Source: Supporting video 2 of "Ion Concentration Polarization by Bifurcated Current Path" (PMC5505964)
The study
The authors build microfluidic devices in which a strip of Nafion, a cation-selective nanoporous membrane, protrudes a length L along the main microchannel (200 µm wide, 15 µm deep). A dc voltage across the membrane creates an ion depletion zone, which acts as a barrier to charged particles. They test how the protruding strip affects this process.

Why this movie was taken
It tests the device as a concentrator of fragile cells. The sample is human whole blood mixed with 1× PBS and 500 mM EDTA (1:50:0.5 by volume), supplied continuously. No fluorescent marker is described for this test; the small round objects are red blood cells (RBCs) in a yellow-orange microscope view. After a title card, two devices are shown, both at 50 V: L = 1000 µm (top) and L = 6500 µm (bottom). White arrows at left mark the direction of pressure and electro-osmosis, left to right. Scale bars 100 µm. Text labels are overlaid in at least some frames. Frame interval not stated.

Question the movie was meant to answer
How do RBCs behave, where do they go and what state are they in over time, with each membrane length?

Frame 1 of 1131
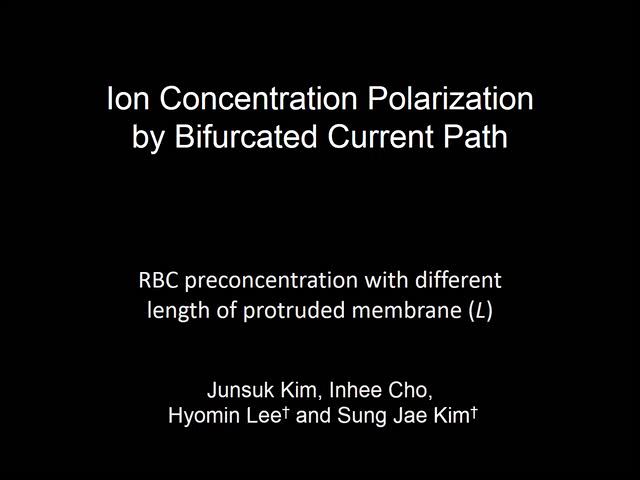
The system is a stream of human red blood cells (RBCs) about to meet an ion-depleted barrier, but this frame is only the title card, naming RBC preconcentration at different protruded membrane lengths. No cells are visible, so their state cannot be judged yet.

RBCs are flexible, haemoglobin-filled discs about 8 µm across, so they should fit within the 15 µm deep channel. Sialic acid on surface glycoproteins makes them negatively charged. PBS keeps them near osmotic balance, while EDTA, about 5 mM after mixing, chelates calcium and blocks clotting.

Under voltage, Nafion passes cations and the salt beside it becomes depleted. Pressure and electro-osmosis should carry cells toward this zone, where the amplified electric field pushes negative cells back; they should accumulate where the two balance.

That barrier is also a hazard. Low salt can draw water into an RBC until it swells and bursts, and a strong field can permeabilise its membrane. The experiment compares L = 1000 and 6500 µm at the same 50 V. The longer strip offers current an extended path through the membrane, which probably changes the local field and the barrier's stability. The test is whether cells gather, escape or lyse.

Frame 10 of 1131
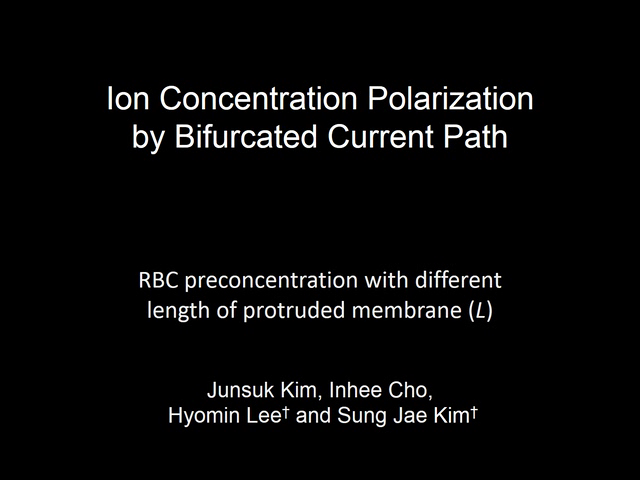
The red cells are still out of view: the title card holds unchanged through frame 10, so this interval says nothing about whether they flow, gather or lyse, and no experimental time can be counted from it.

When the channels appear, the cells' own haemoglobin will be a useful readout, since no added marker is described. An intact RBC keeps its haemoglobin behind its membrane and should stand out as a sharp, round body. A lysed one would release it and fade to a pale ghost, so cells that vanish in place would suggest rupture, whereas cells that travel past the barrier would suggest leakage. Stalled cells whose number grows upstream would indicate true concentration. Focus changes could mimic fading, so loss of contrast alone would not prove lysis.

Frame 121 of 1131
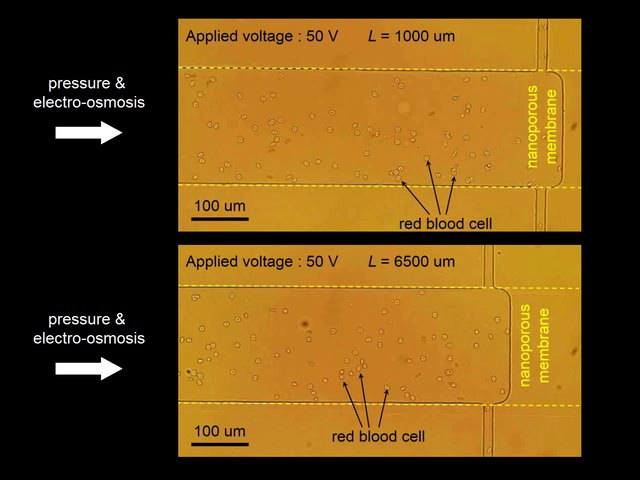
The red cells start out dispersed and apparently intact in both devices, giving the baseline for concentration and damage. They lie singly or in small groups across the channel, mostly as sharply outlined bodies about 8–10 µm wide with a distinct centre. This suits discocytes seen face-on; the narrower profiles are probably tilted cells. There is no widespread ghosting, and the largely separate cells suit dilute, EDTA-treated blood.

The authors' outline of the Nafion runs along both channel walls and out of view upstream, so every cell here already lies over the strip; the rounded edge is the channel's closed end, beside its narrow side outlets. Neither device holds a dense band of stalled cells. With L = 1000 µm, cells thin out over roughly the last 100 µm before the closed end, although a few remain there; with L = 6500 µm, they reach almost to it. The sparse stretch could be early repulsion from an ion-depleted zone, but uneven cell arrival would look the same. Despite the 50 V label, this first view cannot show how long the field has acted, or whether the cells are moving.

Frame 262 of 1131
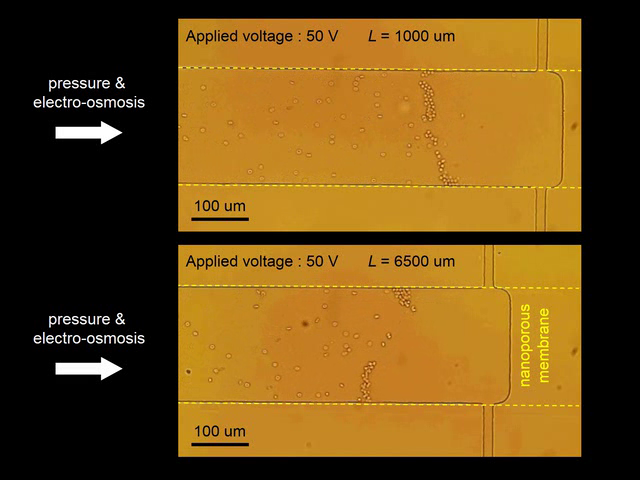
The RBCs are now being stopped and swept back by a growing ion depletion zone, so both devices have begun to concentrate them. The cells first stay still, a held image for labelling, then flow over the strip as far as the channel's closed end. Next they collect into a front that forms beside that end and retreats upstream, leaving almost no cells behind it. By now it lies roughly 190–240 µm from the closed end at L = 1000 µm and 190–250 µm at L = 6500 µm. Starting there, rather than at the strip's free tip, matches the authors' 1 M salt recording (Supporting video 1); their 1 mM case starts at the tip. In salty PBS, current probably runs through the solution to the far end before entering the Nafion. Oncoming cells still arrive, so the front probably marks where electric repulsion balances the flow carrying them in.

The shorter strip holds a nearly continuous line, while the longer has clusters near both walls and a sparse centre, perhaps from uneven flow or fewer arrivals. Front cells look more compact and refractile, suggesting tilting or early osmotic rounding; no ghosts are evident. Since cells did reach the closed end at L = 1000 µm, the early sparse stretch there was probably uneven arrival.

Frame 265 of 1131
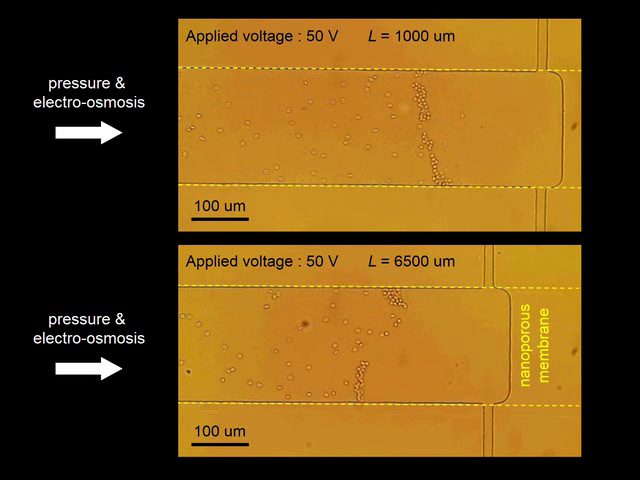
The depletion zone is still growing, pushing the RBC front upstream against the flow that feeds it. The front retreats steadily, by about 15–18 µm at L = 1000 µm and 10–17 µm at L = 6500 µm, while free cells behind it advance about 20–27 µm. The earlier balance point is therefore a moving one, not a steady trap. With the shorter strip, a few arrivals halt at the line and begin to fill its central gap.

With the longer strip, mid-channel cells veer toward the cluster at one wall as they near the front, leaving the centre open. Sideways flow or an uneven field at the depletion boundary probably steers them; vortices are known at such boundaries, but no full swirl is visible here.

Front cells remain compact, refractile and separately outlined, with no fading or ghosts, so lysis is not evident. One small body ahead of the shorter-strip front stays fixed, probably stuck to a surface, and does not show leakage.

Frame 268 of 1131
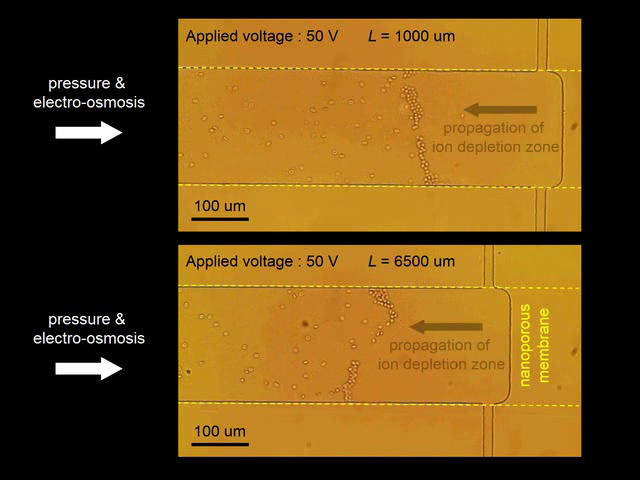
The ion depletion zone keeps expanding upstream, and the RBC line rides its leading edge; the authors' new label names the same process. The front retreats by about 13–19 µm at L = 1000 µm and 18–24 µm at L = 6500 µm, while free cells advance about 30 µm toward it. Convection therefore still delivers cells, and negatively charged RBCs probably turn back where the local field strengthens.

With the shorter strip, the line stays one to a few cells deep, tightening as stragglers join its lower half. With the longer strip, arriving cells extend the upper-wall cluster into a hooked strand toward mid-channel, so the centre is now partly filled rather than staying open. That curved shape suggests the depletion boundary itself is uneven across the channel.

Cells in both lines remain compact, with sharp outlines, and none is visibly crossing or fading. At this stage, both devices are concentrating RBCs without evident lysis.

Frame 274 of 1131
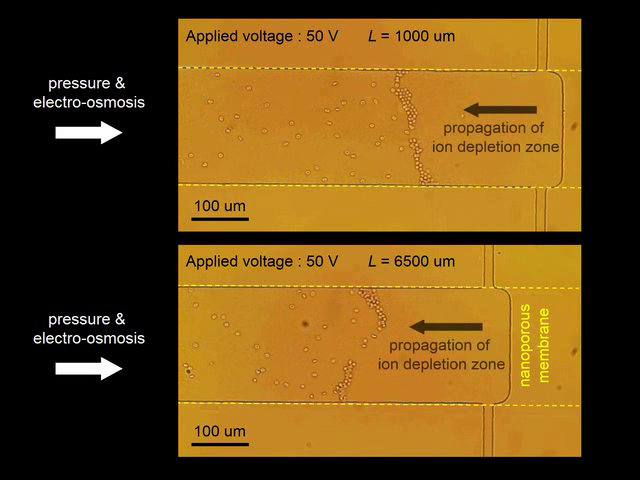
The depletion zone is still driving the RBC line upstream, so cells are gathered in two ways at once: flow delivers them and the moving front overtakes them. Free cells advance about 18–27 µm, while the line retreats about 8–13 µm at L = 1000 µm and 9–17 µm at L = 6500 µm. The longer strip's lead in retreat is small and varies along its front, so it does not yet establish a length effect.

With the shorter strip, stragglers near one wall merge into the line, leaving only a small mid-channel gap. With the longer strip, the mid-channel strand still lags behind the cells at either wall, closer to the channel's closed end, and the opening beside it is narrowing. That bow probably reflects uneven flow or depletion across the channel.

Front cells stay refractile and separately outlined, with none visibly crossing or fading. Crowding has not visibly led to lysis, although subtle swelling would be hard to resolve here.

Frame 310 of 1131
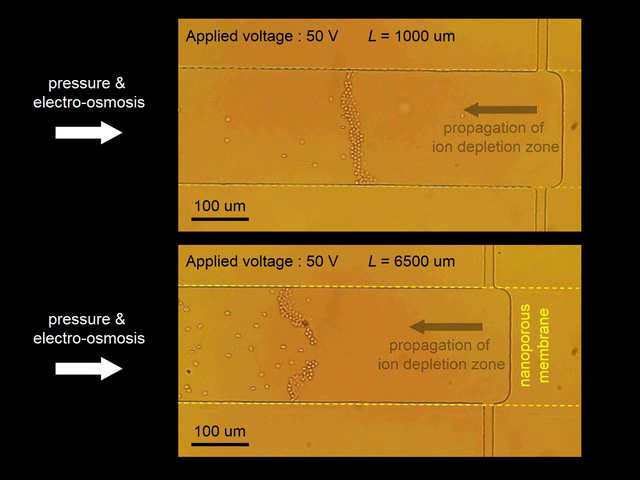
The depletion zone is still expanding at 50 V and has pushed the RBC front back another 90–110 µm at L = 1000 µm and about 80–140 µm at L = 6500 µm. Both fronts, still over their strips, now stand roughly 350–390 µm from the channel's closed end, so neither length clearly has the stronger barrier.

With the shorter strip, the mid-channel gap closes, and the cells pack into a nearly straight band two to four cells deep. Few free cells remain upstream, so its growth is now probably limited by supply. With the longer strip, the two clusters join into a bowed chain, but a gap of about 30 µm reopens by the end as cells regroup on either side. That suggests loosely held, mobile cells and persistent sideways flow or field unevenness, rather than firm clumping.

Front cells remain refractile and separate, with no evident lysis. The pale spot behind the shorter-strip front is fixed and larger than an RBC, so it is unlikely to be a ghost.

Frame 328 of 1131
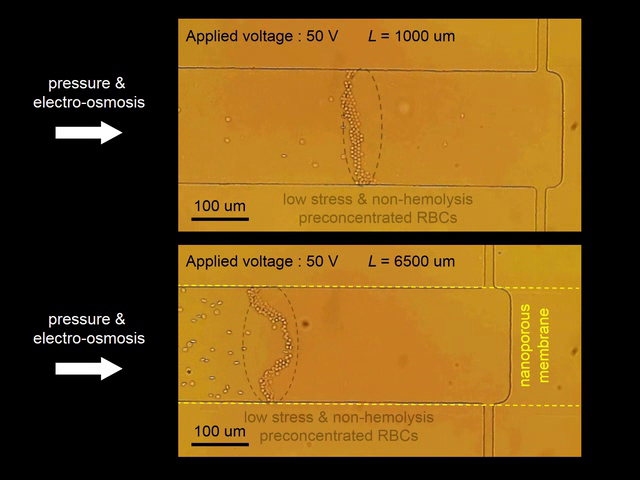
With the longer strip, the ion depletion zone keeps driving the RBC line upstream along the Nafion, by about 35–60 µm, to roughly 380–390 µm from the channel's closed end at mid-channel and 430–460 µm near the walls. The mid-channel gap closes early as cells from both sides meet, leaving a continuous, bowed chain one to three cells deep. This re-joining supports the idea of mobile, unclumped cells; the persistent bow suggests a lasting unevenness in flow or depletion across the channel. Many free cells still approach, so supply continues. The dark spot once within this front stays put as the cells retreat, so it is probably stuck debris.

With the shorter strip, even the free cells are motionless, which points to a held image rather than a balanced front, so retreat rates cannot be compared here.

The authors now label both bands "low stress & non-hemolysis". The cells' sharp, refractile outlines and the lack of ghosts are consistent with no gross lysis, but stress, slight swelling or small haemoglobin leaks cannot be judged by eye.

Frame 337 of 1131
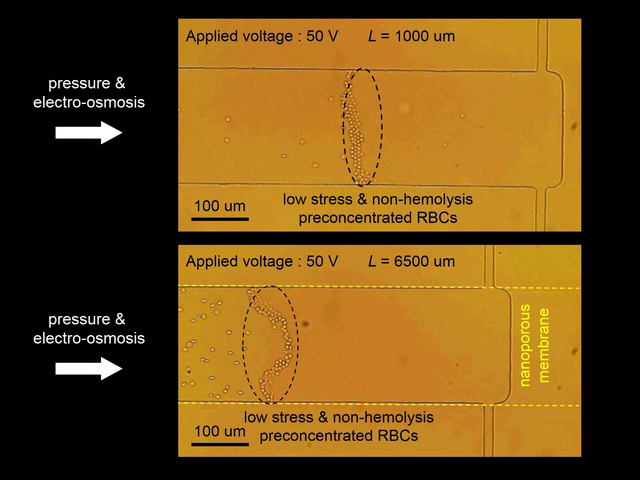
The red cells did not visibly change over this interval: in both devices the bands and even the free cells stay fixed while the authors' label darkens, so this is almost certainly a held image. It cannot show that the depletion zone has stopped growing or that cells tolerate longer exposure.

The still does allow a check of cell state. Cells in both bands remain separately outlined and refractile even where packed side by side, and they look rounder than many of the oval free cells upstream of the longer-strip front. That could reflect a change of orientation in the stronger field or slight osmotic rounding, and one view cannot separate them. The darker tint around the bands extends past the channel walls, so it is probably uneven illumination rather than released haemoglobin. The "non-hemolysis" label therefore fits the visible cells, but "low stress" remains the authors' interpretation.

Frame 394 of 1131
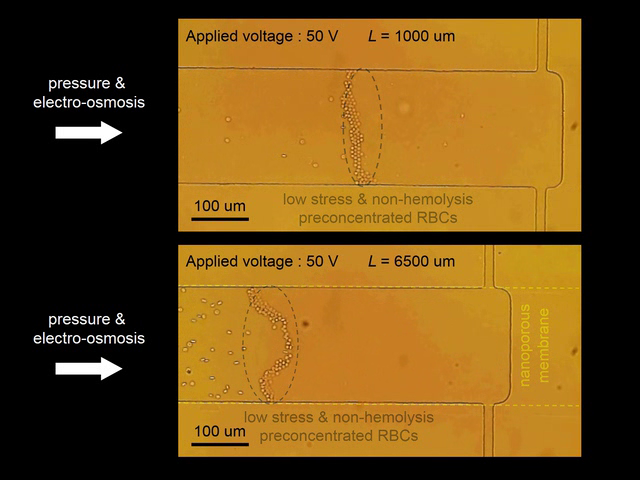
The red cells show no biological change here: both bands and all the free cells keep exactly the same positions while only the authors' labels fade, so the held image continues. The pause adds no known exposure to field or low salt, and the unchanged cells should not be counted as surviving longer.

The still does preserve the state from which the next stage will be judged. With L = 1000 µm, a compact band has few cells left upstream to feed it; with L = 6500 µm, the bowed chain still has dozens of intact-looking cells behind it. If the longer-strip band later becomes larger, this unequal supply could explain it without any effect of membrane length.

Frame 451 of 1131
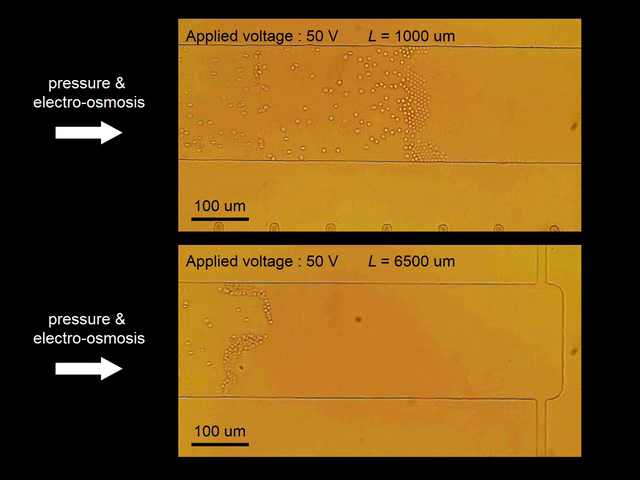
The depletion zone is expanding again in both devices, now faster with the shorter strip. By about two-thirds of the interval its RBC front has retreated some 180–200 µm, against roughly 100 µm at L = 6500 µm; by the end, allowing for the moving view, it is about 340 against 130 µm. Cells arriving at L = 1000 µm move at only about 3 µm per frame before the view shifts, half their earlier pace, so faster playback does not explain the faster front; a weaker opposing flow might.

With L = 1000 µm, following the front upstream reveals dozens of oncoming cells, so the scarce supply was temporary. They join the rear, while the membrane-side cells form a regular, roughly hexagonal array; such spacing suggests that the cells repel or hydrodynamically separate one another rather than clump. The foremost are about half as bright as those at the rear while fresh arrivals look sharp, raising possible swelling or haemoglobin loss; lying at another depth could also dim them. A few cells also cling to one line across the channel, about 260 µm upstream of the front, probably at an edge in the surface.

With L = 6500 µm, the chain breaks at mid-channel and its halves bend apart, leaving an opening of about 25–30 µm. Sideways flow or an uneven field probably pulls them apart. None is clearly passing through.

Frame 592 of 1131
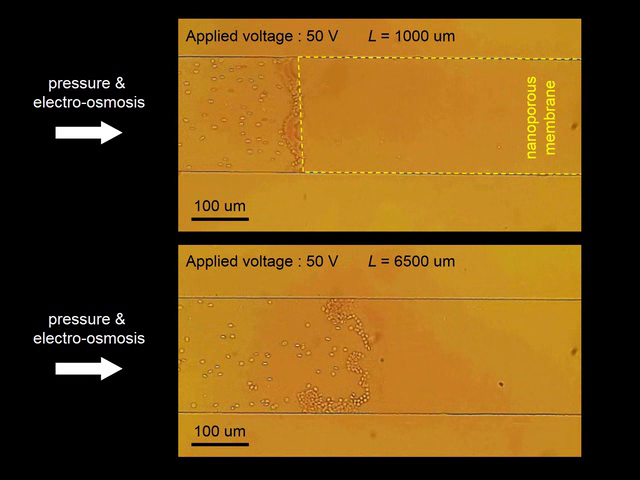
With the shorter strip, the depletion front has reached the membrane's upstream tip, about 1 mm from the closed end where it began, and stopped retreating; the red cells there lose their orderly packing. It meets the cells already clinging along that line, so the strip's edge was probably what held them. As it arrives, the paler cells of the membrane-side array fade further and vanish within about 20 frames, while cells upstream stay sharp, so blurring of the whole view cannot explain it. A thin line is left, which buckles into scalloped, smeared arcs pinned at the tip, and reddish patches appear inside them while intact cells keep arriving. Current probably concentrates at the tip, exposing cells to a stronger field and vortical flow. Electroporated human red cells are known to lose refractility over about 1.5 s as haemoglobin leaves [PMC10097772], so the fading strengthens the suspicion of haemolysis, although some pale cells may simply have merged into the line.

At L = 6500 µm, the front keeps moving upstream over its strip, by about 130 µm in the second half. Its gap closes and reopens as cells pile up near both walls, still separately outlined and refractile, with no evident lysis.

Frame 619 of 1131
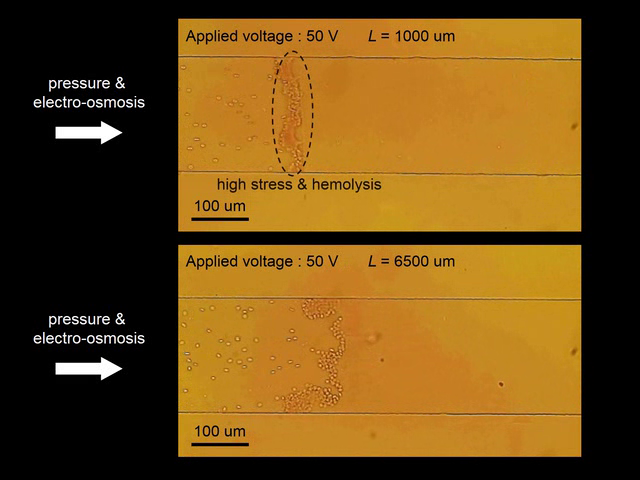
With the shorter strip, the red cells remain trapped at the membrane tip, where damage probably competes with resupply. The depletion front no longer retreats appreciably, but the disturbed band broadens to roughly 30–40 µm as free cells upstream thin out. Within it, individually outlined cells lie beside smeared, reddish patches where outlines are lost. The authors now label this "high stress & hemolysis". Released haemoglobin would explain the patches, probably from a concentrated field and low salt making membranes leak, but overlapping or fast-swirling cells could look similar. No single cell can be followed through rupture.

With L = 6500 µm, the front keeps moving upstream, by about 40–45 µm at mid-channel and 30 µm at the wall clusters, so its bow flattens. The mid-channel pieces join early into a nearly continuous chain, and these cells stay sharp and refractile without ghosts. Same voltage, different fate; but this front is only about 0.8 mm from its closed end and still over the Nafion, far short of a tip 6.5 mm away. The contrast is therefore between a front stopped at a tip and one still travelling, and field strength is not measured here.

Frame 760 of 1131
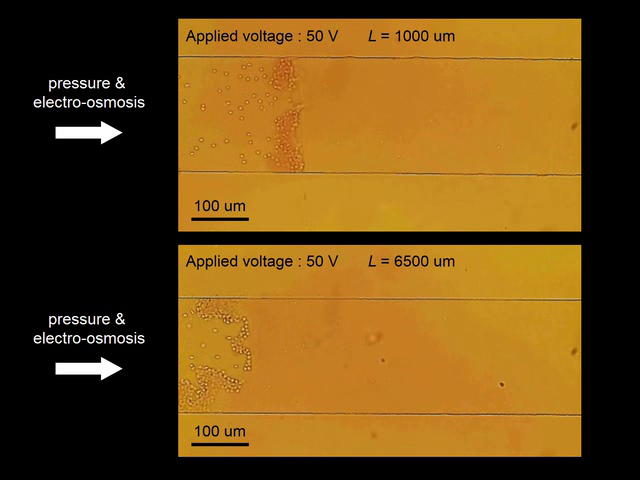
The two red-cell traps have now clearly diverged: the shorter strip pins its band at the membrane tip, while the longer strip's depletion zone keeps driving an orderly front upstream.

At L = 1000 µm, the front stays put and the band grows to about 50 µm deep as cells arrive. Its pieces repeatedly join and part, leaving a mid-channel opening of about 25–30 µm edged by a pale wisp, so flow is probably still recirculating at the tip. Many cells within the reddish tint are individually outlined, so packed intact cells explain at least part of the colour I linked to released haemoglobin. Haemolysis remains plausible for the blurred patches, but no rupture or spreading plume is visible.

At L = 6500 µm, the mid-channel front retreats steadily by about 160 µm, and the bow persists, so its earlier flattening was temporary. Front cells remain sharp and refractile. Fainter outlines in the wall clusters could be stacking or defocus, not ghosts. No intact cells clearly cross either barrier.

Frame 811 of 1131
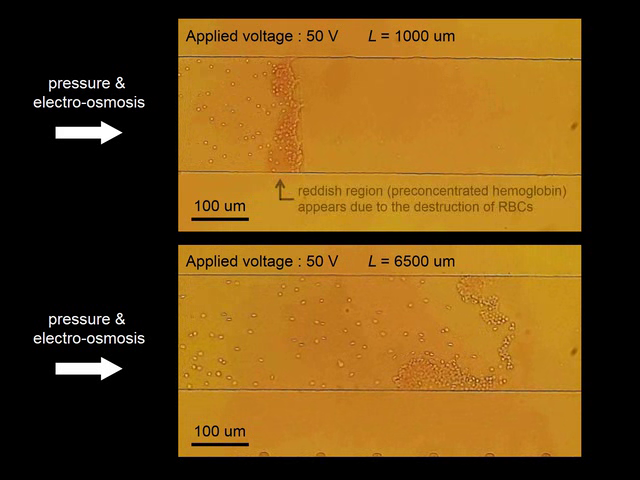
The red cells at the short strip's tip now probably sit in haemoglobin spilled by ruptured neighbours. At L = 1000 µm, the band stays pinned, and arriving cells fill most of its mid-channel opening. The reddish tint now extends around widely spaced intact cells near the lower wall, so packing alone no longer explains it as well as I suggested. The authors call it "preconcentrated hemoglobin"; haemoglobin is weakly negative at physiological pH, so the same barrier could hold it. Smeared outlines on the membrane side may be ghosts or membrane fragments, though no rupture is seen.

At L = 6500 µm, the view follows the front upstream, so its apparent forward jump is not escape. Once the view steadies, the front still retreats about 5–20 µm, and dozens of intact cells keep arriving. Its larger wall clusters also look reddish, yet are full of separately outlined cells, which supports stacking there and shows that colour alone cannot diagnose lysis.

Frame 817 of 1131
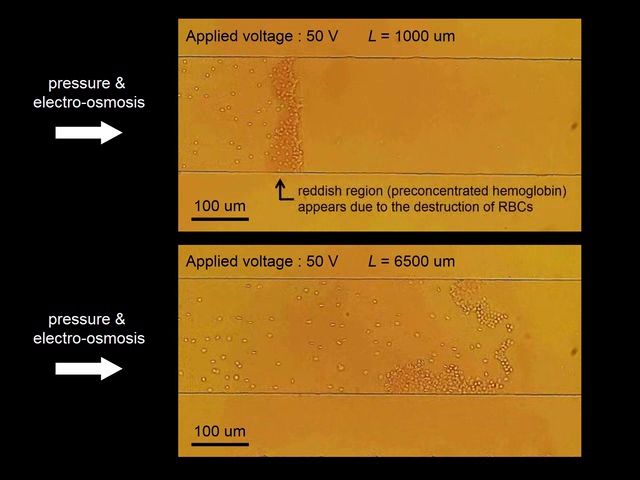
At the short strip's tip, new arrivals keep replacing red cells in a band that no longer moves. With L = 1000 µm, cells close the remaining mid-channel opening, so the reddish band, still about 50 µm deep, now spans the channel. The tint surrounds separated, sharply outlined cells, while the membrane-side edge stays smeared. This fits released haemoglobin held alongside intact cells, but no cell is seen to burst.

With L = 6500 µm, the depletion zone is still growing, though unevenly: the wall clusters extend upstream by about 10–17 µm, while the mid-channel front retreats by only a few. The bow deepens and the chain parts into short pieces. Because flow in so shallow a channel should be fairly uniform away from the side walls, recirculation or uneven depletion probably shapes the bow. The lower cluster loosens as it lengthens, exposing bright, separate cells, which further supports stacking rather than lysis there.

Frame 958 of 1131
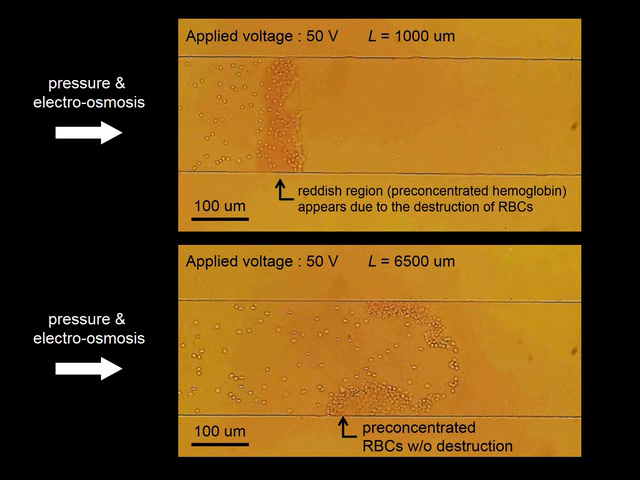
The short strip's tip continues to hold what is probably a growing pool of haemoglobin, while the longer strip is still sweeping cells upstream. At L = 1000 µm, the membrane-side edge stays near the tip and the reddish zone thickens upstream by roughly 10–15 µm, most near the lower wall. There it extends into space with few cells, strengthening the case for dissolved haemoglobin over packing. A mid-channel notch reopens, so the flow there is probably still unsteady.

At L = 6500 µm, the mid-channel front retreats about 100 µm and then nearly stalls, while the wall clusters keep extending upstream. The chain bends, breaks and rejoins into a rounded arc as cells fold into the lower cluster, which thickens into a lobe, probably shaped by recirculation. Its rim cells remain refractile and separate, consistent with the authors' label, "preconcentrated RBCs w/o destruction". Its core is reddish and poorly resolved: stacking is likely, but slight leakage cannot be excluded. No pool spreads beyond the cells.

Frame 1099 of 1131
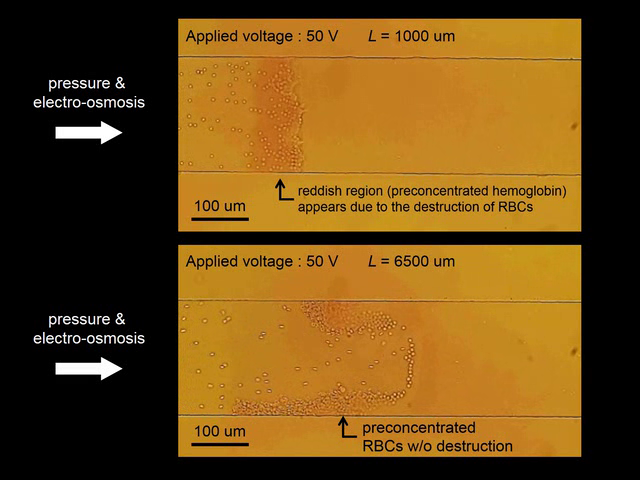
The longer strip's depletion zone is advancing again, so the near-stall I noted was temporary. At L = 6500 µm, the mid-channel front retreats fairly steadily by about 75–80 µm, while the wall clusters extend farther upstream, by roughly 115 µm on the upper side and 165 µm on the lower. Cells first bridge the channel in a continuous arc; the upper strand then kinks, breaks and folds toward its wall cluster before a single-file chain re-forms. Recirculation or shifting depletion probably drives this cycle, feeding cells to the walls. As the lower lobe flattens and spreads, its reddish core opens into more resolvable cells without leaving a pool behind, strengthening the case for stacking, though slight leakage remains possible.

At L = 1000 µm, the membrane-side edge stays pinned at the tip and the mid-channel notch fills. The reddish zone thickens upstream by another 10–20 µm, to about 80 µm, around well-separated cells, as expected if haemoglobin keeps accumulating; no individual rupture is seen.

